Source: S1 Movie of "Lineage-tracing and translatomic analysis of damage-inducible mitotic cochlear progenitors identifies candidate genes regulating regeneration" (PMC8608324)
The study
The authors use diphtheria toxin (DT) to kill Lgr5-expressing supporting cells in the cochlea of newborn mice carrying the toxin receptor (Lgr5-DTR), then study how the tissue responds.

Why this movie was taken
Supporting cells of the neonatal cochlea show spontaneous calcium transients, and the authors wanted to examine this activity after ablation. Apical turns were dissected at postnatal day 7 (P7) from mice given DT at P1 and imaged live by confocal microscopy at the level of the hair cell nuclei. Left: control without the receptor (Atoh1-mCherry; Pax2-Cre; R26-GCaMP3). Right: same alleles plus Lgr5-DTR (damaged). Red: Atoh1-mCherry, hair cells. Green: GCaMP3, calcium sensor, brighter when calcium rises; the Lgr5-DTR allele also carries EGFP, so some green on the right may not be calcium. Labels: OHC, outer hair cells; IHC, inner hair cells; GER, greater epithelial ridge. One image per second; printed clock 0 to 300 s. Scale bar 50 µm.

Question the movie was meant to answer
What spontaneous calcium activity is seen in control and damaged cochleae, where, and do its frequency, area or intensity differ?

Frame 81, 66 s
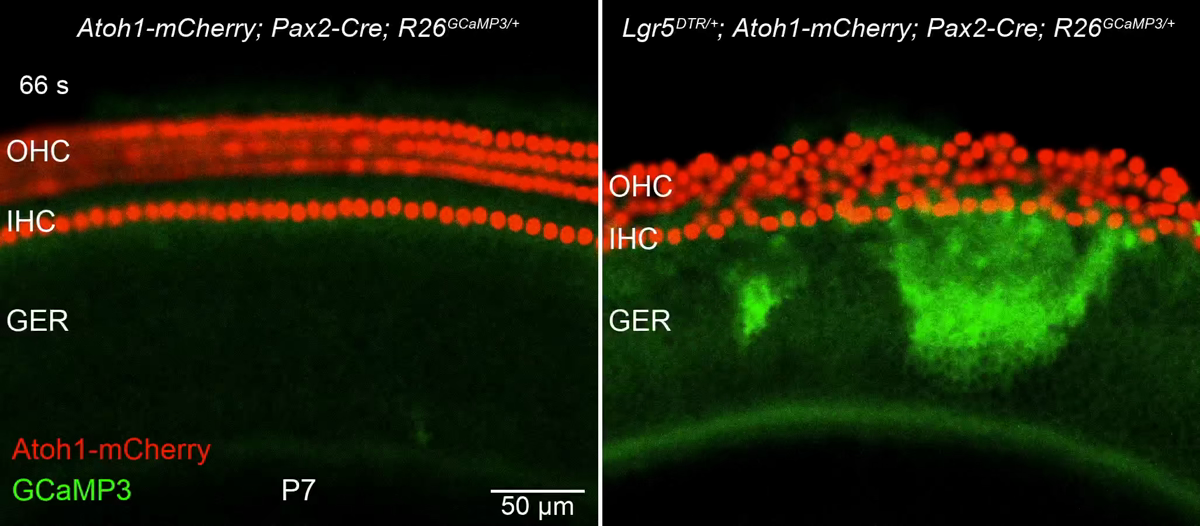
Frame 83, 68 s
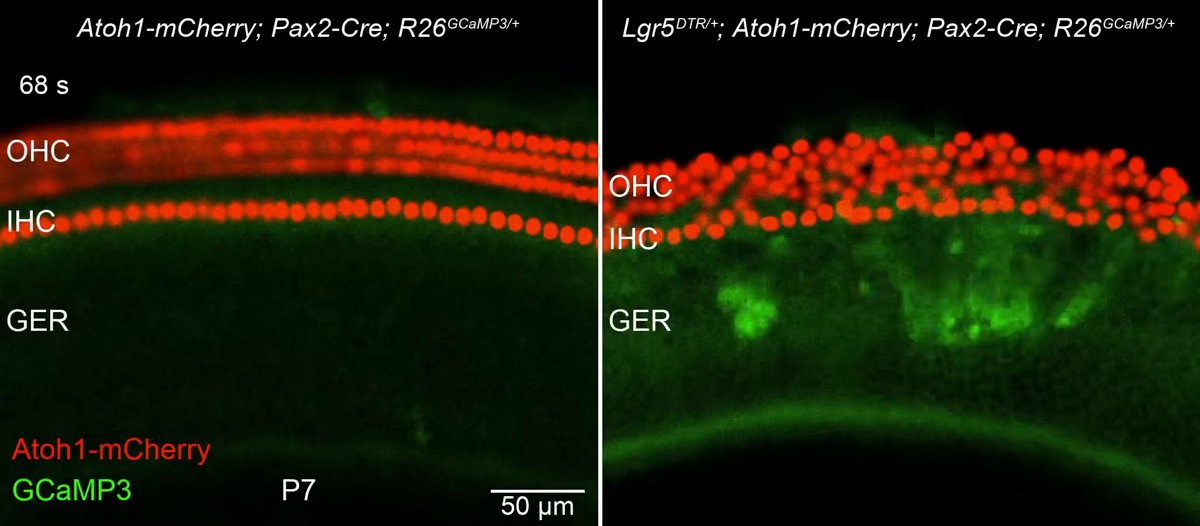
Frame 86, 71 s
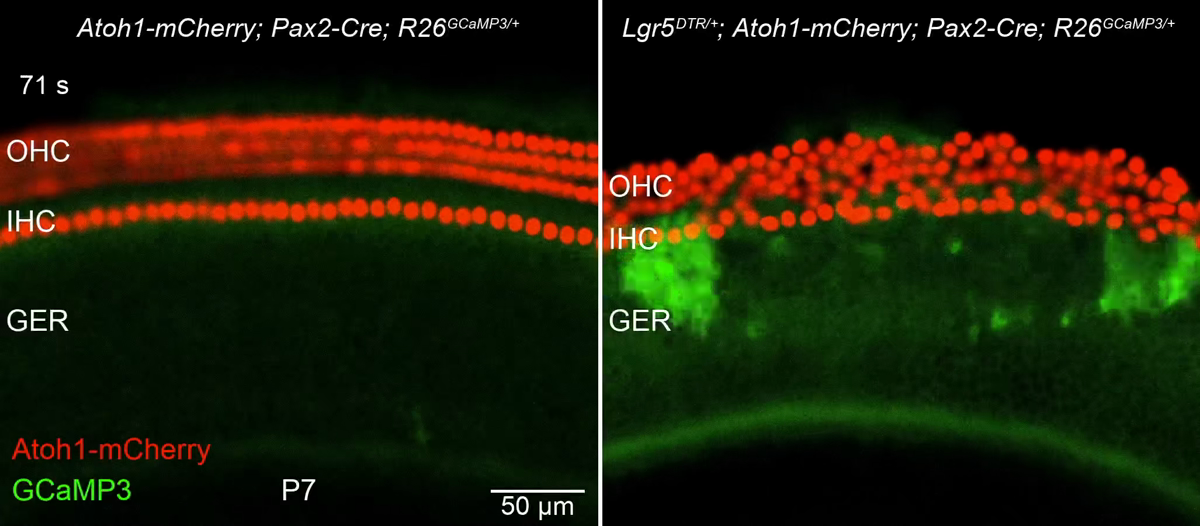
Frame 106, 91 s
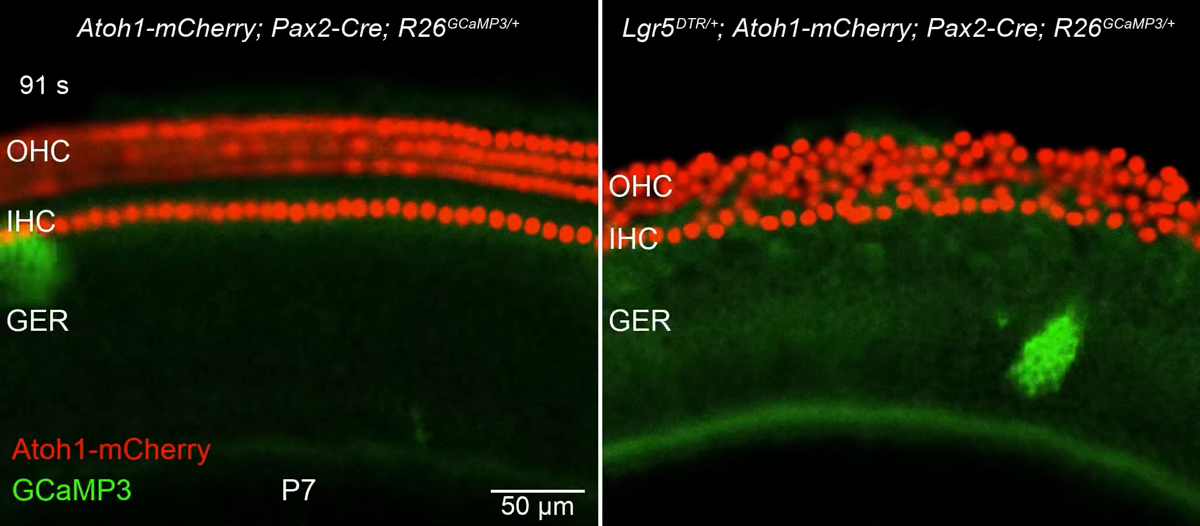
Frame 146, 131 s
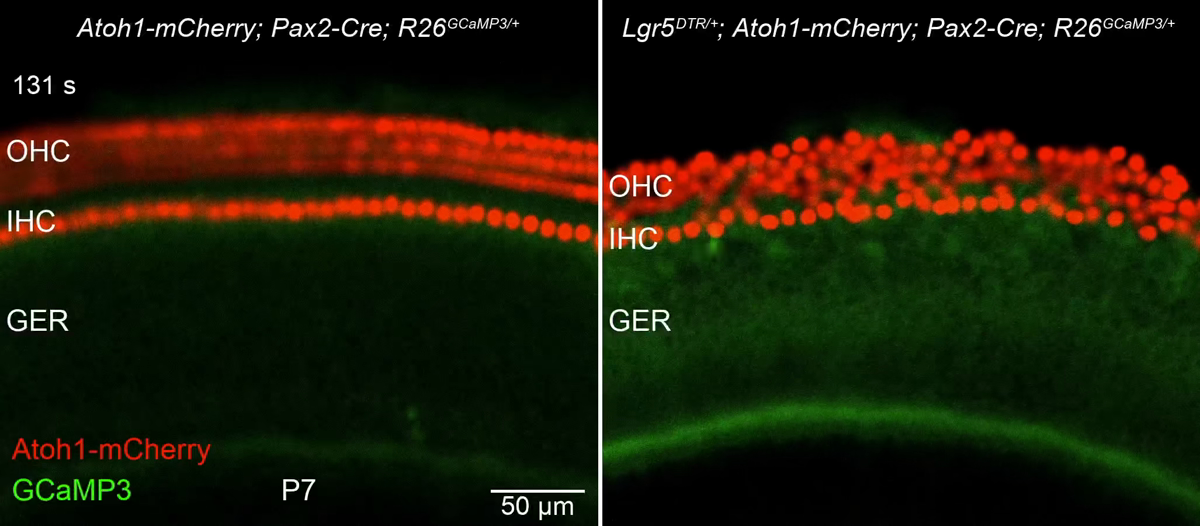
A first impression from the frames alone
One GER cell stays lit for nearly a minute after two separate events. Frames: one small cell is still bright after the wave at about 65 s and stays lit through 71, 75, 84, 102, 111 and 120 s. It is dark by about 124 s, relights with the 214 s event, and is still weakly visible at 272-273 s. The two episodes last about 55-60 s each, while surrounding cells recover within seconds. Its close partner joins after the 91 s event and again after 214 s, but recovers at its own time. The cell at first paired with it, about 35 µm away, is different and drops out after about 93 s. The similar duration at one address, starting from dark each time, argues against fixed EGFP and debris and for a property of the cell. Inference: slow clearance, store-operated entry, stress, or a distinct state such as a damage-activated progenitor.

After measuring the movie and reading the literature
A few ridge cells stay lit after waves
In one damaged newborn mouse cochlea, three small cells beside the hair cells kept their calcium signal high for about 30 to 60 seconds after strong events while neighbours recovered within seconds, and two of the three did it twice.

What cannot be decided comes first. There is one explant, no second movie, no drug, no viability or lineage marker, and no control ridge struck equally hard. Cause, cell identity and any link to damage are therefore untested.

What is seen is clear. The greater epithelial ridge of this damaged cochlea is swept by calcium events that usually end within seconds: median 3 s, 95th percentile 9 s. Three cells behave differently. Cell A, about 51 µm from the inner hair cell row, is lit from 67 to 123 s and from 214 to 275 s. Its partner B, 8 µm away, is lit from 90 to 123 s and from 214 to 259 s. Cell C, 34 µm off, is lit once, from about 66 to 102 s. Two of three repeat, from dark, at an address that moves by no more than about 1 µm. This excludes fixed EGFP and static debris.

The response depends on how hard the cell is struck. In A, B and C, 6 of 6 strong strikes gave a plateau and 0 of 8 weak ones did. It also depends on the cell: of 438 box-strikes at 200 grey levels or more, 8 persisted, all at these addresses. Against a clean rule, a spot touching B reached 196 without a plateau, and at a lower cut-off (180) two of twelve persistent strikes lay elsewhere, near the hair cells.

The first reader's clock-like duration does not hold. A was struck again at 91 s; counted from the last strike, plateaus last 27 to 54 s. In the first episode the pair went dark together, within the roughly 6 s that compression allows.

A sustained calcium entry switched on by strong stimulation would fit, and a store-operated-entry blocker stops laser-evoked ridge waves elsewhere. Stressed cells that cannot clear a large load would fit almost as well: hair cells in explants drift into overload. All five plateau episodes ended at baseline, which argues against dying cells, not strained ones. Nothing supports a progenitor identity beyond location.

The control does not arbitrate. None of 276 box-strikes near its hair cells plateaued, but strengths were not matched, and the ridge further in was almost silent.

The source paper measures frequency, area and intensity; Fig 4 plots brief spikes, and persistence is not mentioned in the passages or letters read. The nearest paper reports border-cell transients often above 10 s in undamaged tissue. What is left as new is small: three deeper ridge cells holding a plateau after strong strikes, two of them twice.

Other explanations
Stressed or injured cells in the explant, including load-dependent failure of calcium clearance: 0.35. For: 3 cells only, compact spots, ex vivo in HBSS, ex vivo IHCs become overloaded in another study. Against: back to baseline after 5 of 5 plateau episodes; no shape change I could see. No viability dye, so not separable from the leading explanation.

Macrophage, other intruding cell or neurite: 0.08. For: small spot with a tail. Against: Pax2-Cre should mark mainly epithelium (established knowledge), and the spots light with the epithelial waves. No marker.

Damage-activated progenitor or another distinct cell state: 0.07. For: the source places dividing progenitors in the GER. Against: no marker, no equally stimulated control.

Artefact (codec persistence, EGFP, saturation, two different cells): 0.05. Against: repeated on and off at one address, plateau at 130-160 is below saturation, drift is small. The shared fall at 118-124 s is blurred by the codec.

Remainder, other causes: 0.05.

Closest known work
Nearest: PMC8455828 (opened in passages). Same: neonatal mouse cochlea, GCaMP; spontaneous transients in inner border cells, part of the GER, often exceed 10 s, and ATP evokes transients over 20 s in the utricle. Differs: undamaged tissue, 7 border cells next to the IHCs at P4. Left as new: 3 cells about 50-57 µm from the IHC row that hold a plateau after strong strikes, 2 of them twice.

PMC8608324 (source, opened in passages): same movie; more, larger and brighter events after damage. Persistence not reported.

PMC11695946 (opened in passages): sustained rise in about 41% of IHCs ex vivo, read as overload; isolated single-cell events were left out of its wave analysis. Differs: hair cells, no recovery.

PMC13402436 (opened in passages): laser-evoked ridge waves blocked by a store-operated-entry blocker; ATP prolongs wave durations. Supports plausibility only.

PMC6484507, PMC8871368, PMC10899329, PMC7015667, PMC13237392, PMC8928193: opened by keyword; no match in the passages returned.
PMC8696258: search abstract only; GER cell death and macrophages at P5-15, bears on the stress and macrophage rivals.

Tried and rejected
First survey ran out of memory. The rerun was contaminated by the brightening deep band and hair-cell focus drift, so I used bin durations with a running baseline and then a strike test that recovers the known A, B and C plateaus. The latter also flagged two sites near the IHC row, and a check shows events of 15-25 s there (for example x779,y246 and x1184,y272): long events are not confined to A, B and C. 'Fixed duration as a cell property' rejected (27-54 s after the last strike). 'Each recovers at its own time' rejected for episode 1. 'Absent in control' not claimed: long runs in the control GER are a faint fixed spot and slow drift, and the 0 of 276 strikes near the IHC row are not matched for strength. 'Sharp threshold' weakened by B2. 'Clearance defect excluded', in my first draft, was too strong and is withdrawn for large loads.

